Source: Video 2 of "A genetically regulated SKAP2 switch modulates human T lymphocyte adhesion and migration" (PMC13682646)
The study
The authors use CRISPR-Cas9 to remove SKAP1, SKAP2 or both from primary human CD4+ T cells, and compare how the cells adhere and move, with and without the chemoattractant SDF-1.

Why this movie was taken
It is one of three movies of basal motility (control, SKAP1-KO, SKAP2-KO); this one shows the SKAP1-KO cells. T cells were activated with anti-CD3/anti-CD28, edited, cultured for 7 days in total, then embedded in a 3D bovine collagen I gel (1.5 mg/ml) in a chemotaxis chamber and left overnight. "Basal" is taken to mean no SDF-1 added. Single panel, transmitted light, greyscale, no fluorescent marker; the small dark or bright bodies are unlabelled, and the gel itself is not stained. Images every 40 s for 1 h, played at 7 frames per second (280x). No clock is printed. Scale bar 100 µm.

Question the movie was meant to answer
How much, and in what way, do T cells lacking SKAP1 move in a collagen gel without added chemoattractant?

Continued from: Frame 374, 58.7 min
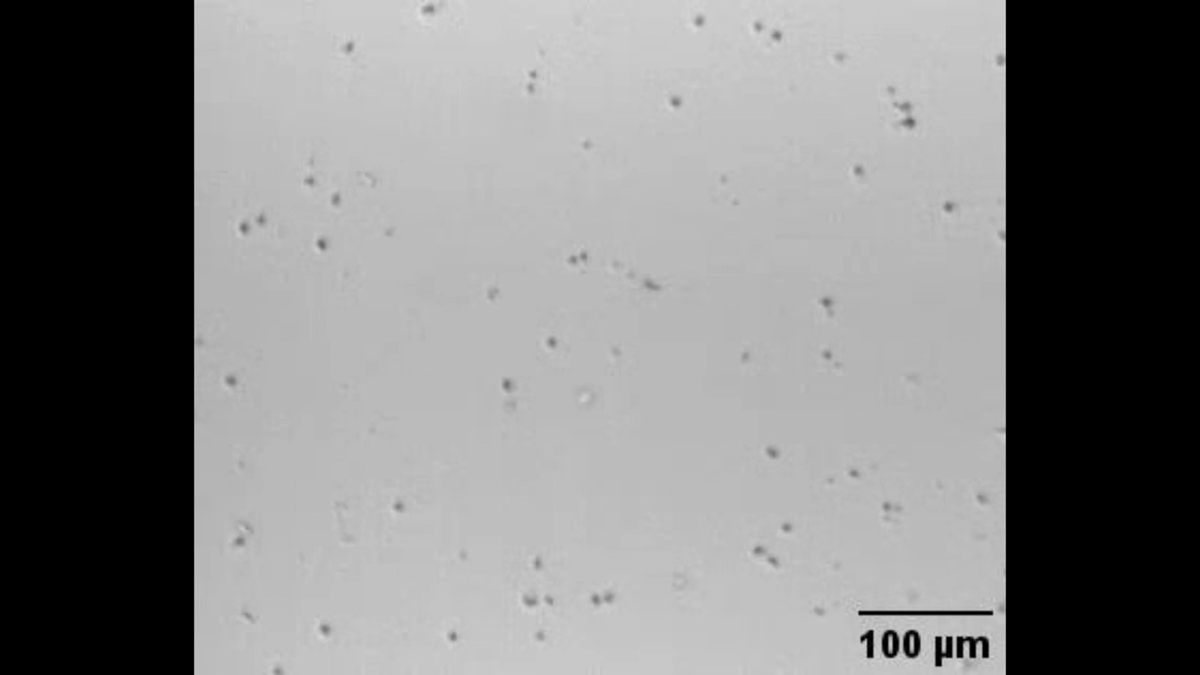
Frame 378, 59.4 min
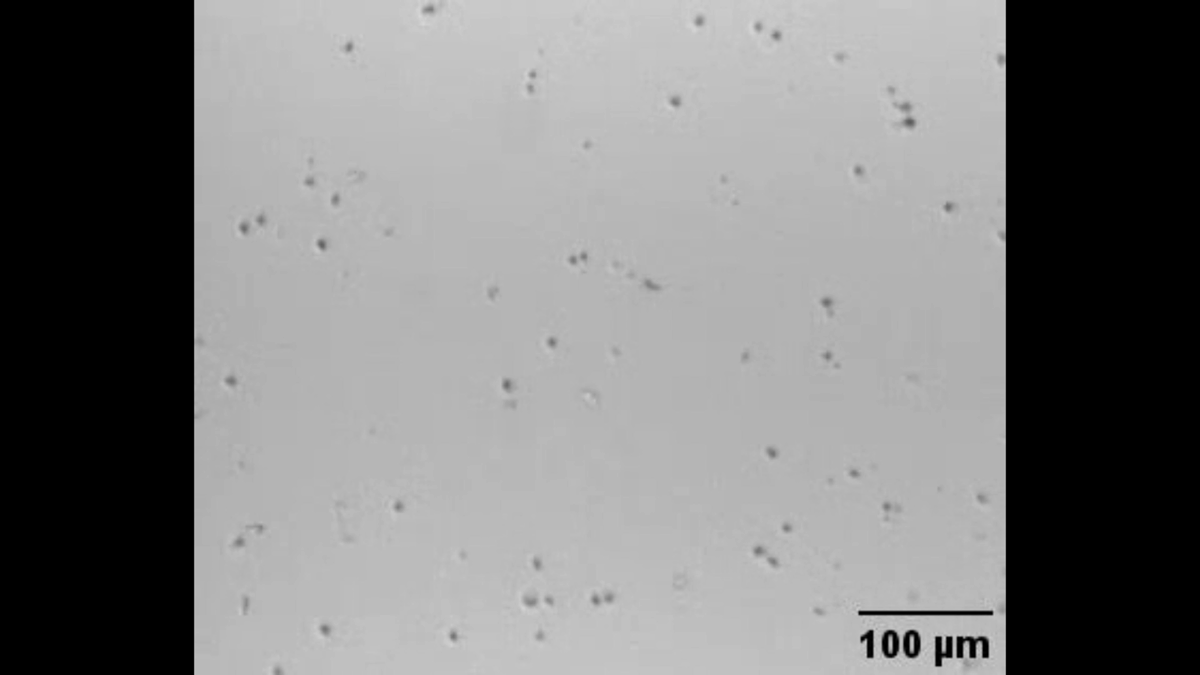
The motile SKAP1-lacking cells are still stepping and steering in the last interval, now mostly in the extending half of their cycle. At lower left, the cell that had drawn up beside a dark neighbour stretches again, and its centre moves from about 10 to 15 µm away. Its stop was therefore probably brief, although its trailing end still lies close to the neighbour. The spindle-shaped migrant below swings its long axis and advances about 8 µm on the new line, as expected if its actin front is shifting sideways or a pore is guiding it.

The upper-left runner stays pale and drawn out over about 9 µm, and the ring-like crawler left of centre creeps about 5 µm farther. The right-hand migrant has left the field.

Most other cells remain stationary. This movie thus shows that a minority can polarize, turn and leave neighbours without SKAP1 or added SDF-1; whether they do so less than normal needs the control.

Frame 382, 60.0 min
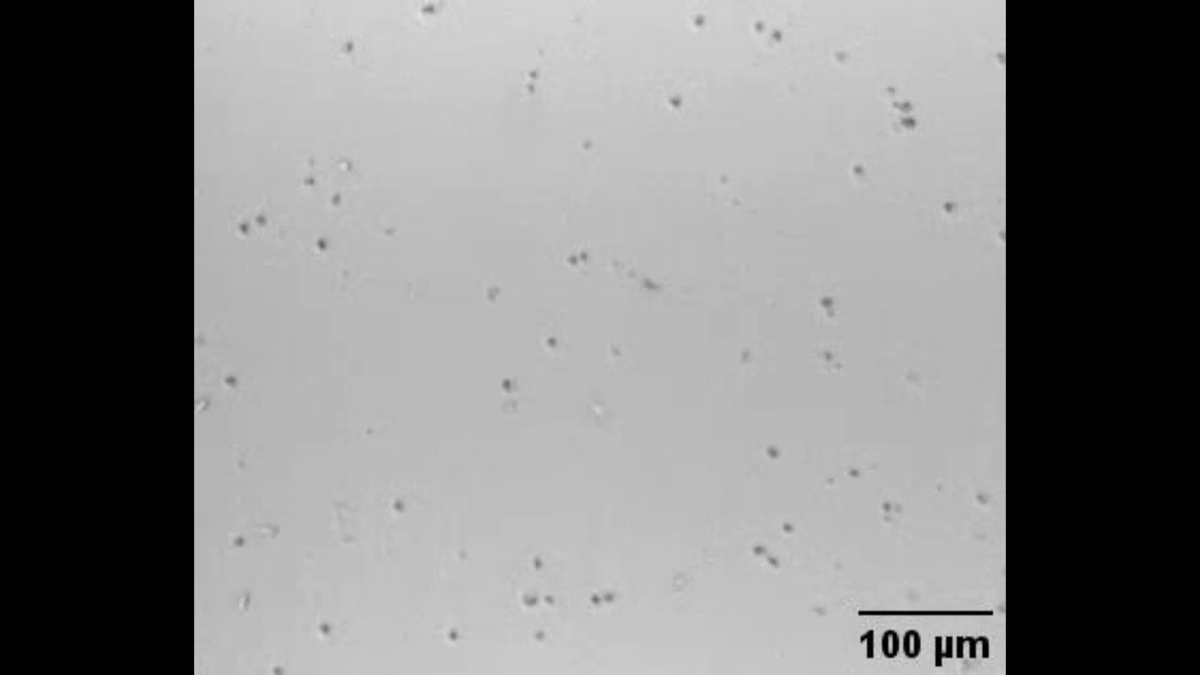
The motile SKAP1-lacking cells are still crawling when recording stops, each at its own stage of the cycle. The upper-left runner draws in its length, going from pale and bent to compact and bright while its centre shifts about 11 µm, as expected if myosin II is pulling up the rear after the last extension. At lower left, the cell that had stretched beside its dark neighbour moves another 8 µm or so away, its centre now about 22 µm off. This confirms that the stop was brief, and the neighbour is not pulled along.

The spindle-shaped migrant below turns from dark to pale with only about 3 µm of shift, so its look can change with little travel. The left-of-centre crawler advances about 10 µm and grows fainter, perhaps by changing depth, while a cell enters at the left edge. Most other cells remain stationary, so movement stays confined to a minority throughout the hour.

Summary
Activated human CD4+ T cells lacking SKAP1 crawl through collagen without added SDF-1, but only a minority does so at any time. Movers alternate between stretched and rounded shapes, as expected of amoeboid migration: actin probably extends the front, and myosin II pulls up the rear. Neither protein is labelled here.

Four pale cells were moving by 1.4 min. Apparently resting cells later joined and then kept going: a dark cell on the left at about 12 min, and two bright ring-like cells at about 20 and 27 min. One migrant, at first beside a dark cell in the lower right half, crawled for nearly the whole hour, covering over 400 µm of path by 47 min. Cells ran mostly at 7-12 µm/min, with the fastest runs near 14-15 µm/min between 35.7 and 58.1 min. They paused, turned sharply (42-44 min) or doubled back (20-28 min). They met stationary cells and usually left within minutes, as at 46-49 and 56 min; two migrants also met and parted at 17.5-19 min. Most of the fifty or more visible bodies scarcely moved and held their arrangement from 0 to 60 min, apart from a slight shift of the whole field.

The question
The movie clearly shows how SKAP1-lacking cells move: intermittently, with shape cycling, long runs, pauses and varied headings. The frames from 12.1 to 20.3, 35.7 to 46.6 and 51.3 to 58.1 min show this best. SKAP1 is therefore not strictly required for basal crawling, assuming editing was complete in the movers.

"How much" is estimated: four or five clear movers at a time, at a median of about 8 µm/min over 2 min. Tracked the same way, the control movie shows about six movers at a time at 6-7 µm/min, and the SKAP2-KO movie about fifteen at 8 µm/min. SKAP1-lacking movers are thus no slower than the control movers in these fields, and not clearly fewer. This is one field each, with different image contrast, unknown numbers of dead cells, and cells entering and leaving, so it cannot establish equality. In mouse T cells, SKAP1 loss likewise left speed and displacement toward SDF-1 unchanged (PMC2845813), and T cell crawling in collagen I can be largely integrin-independent (PMC2276041).

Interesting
1. Appearance at the start largely predicts motility: most pale or ring-like cells moved within the hour, while most dark, compact ones did not. Ring-like cells may be living and poised, and many dark ones dead or quiescent. I am moderately sure, because one faint ring stayed still, one dark cell on the left became a long-lasting migrant, and movers also turn dark. A viability dye and 3D imaging would test this.

2. Migrants often come close to stationary cells, yet these hardly shift and rarely hold them. This could mean weak cell-cell adhesion, perhaps related to SKAP1, dead partners, or simply passage at another depth. I am sure the encounters are brief, but unsure of contact. Confocal tracking of labelled control and knockout cells, with and without LFA-1 blockade, would separate these.

3. Some cells slow and compact before turning, as at 42-44 min, or change shape before restarting (52 min). The front may collapse and re-form, or a pore may block the path. My confidence is low, from few examples. Faster imaging of an F-actin reporter with labelled collagen would distinguish them.

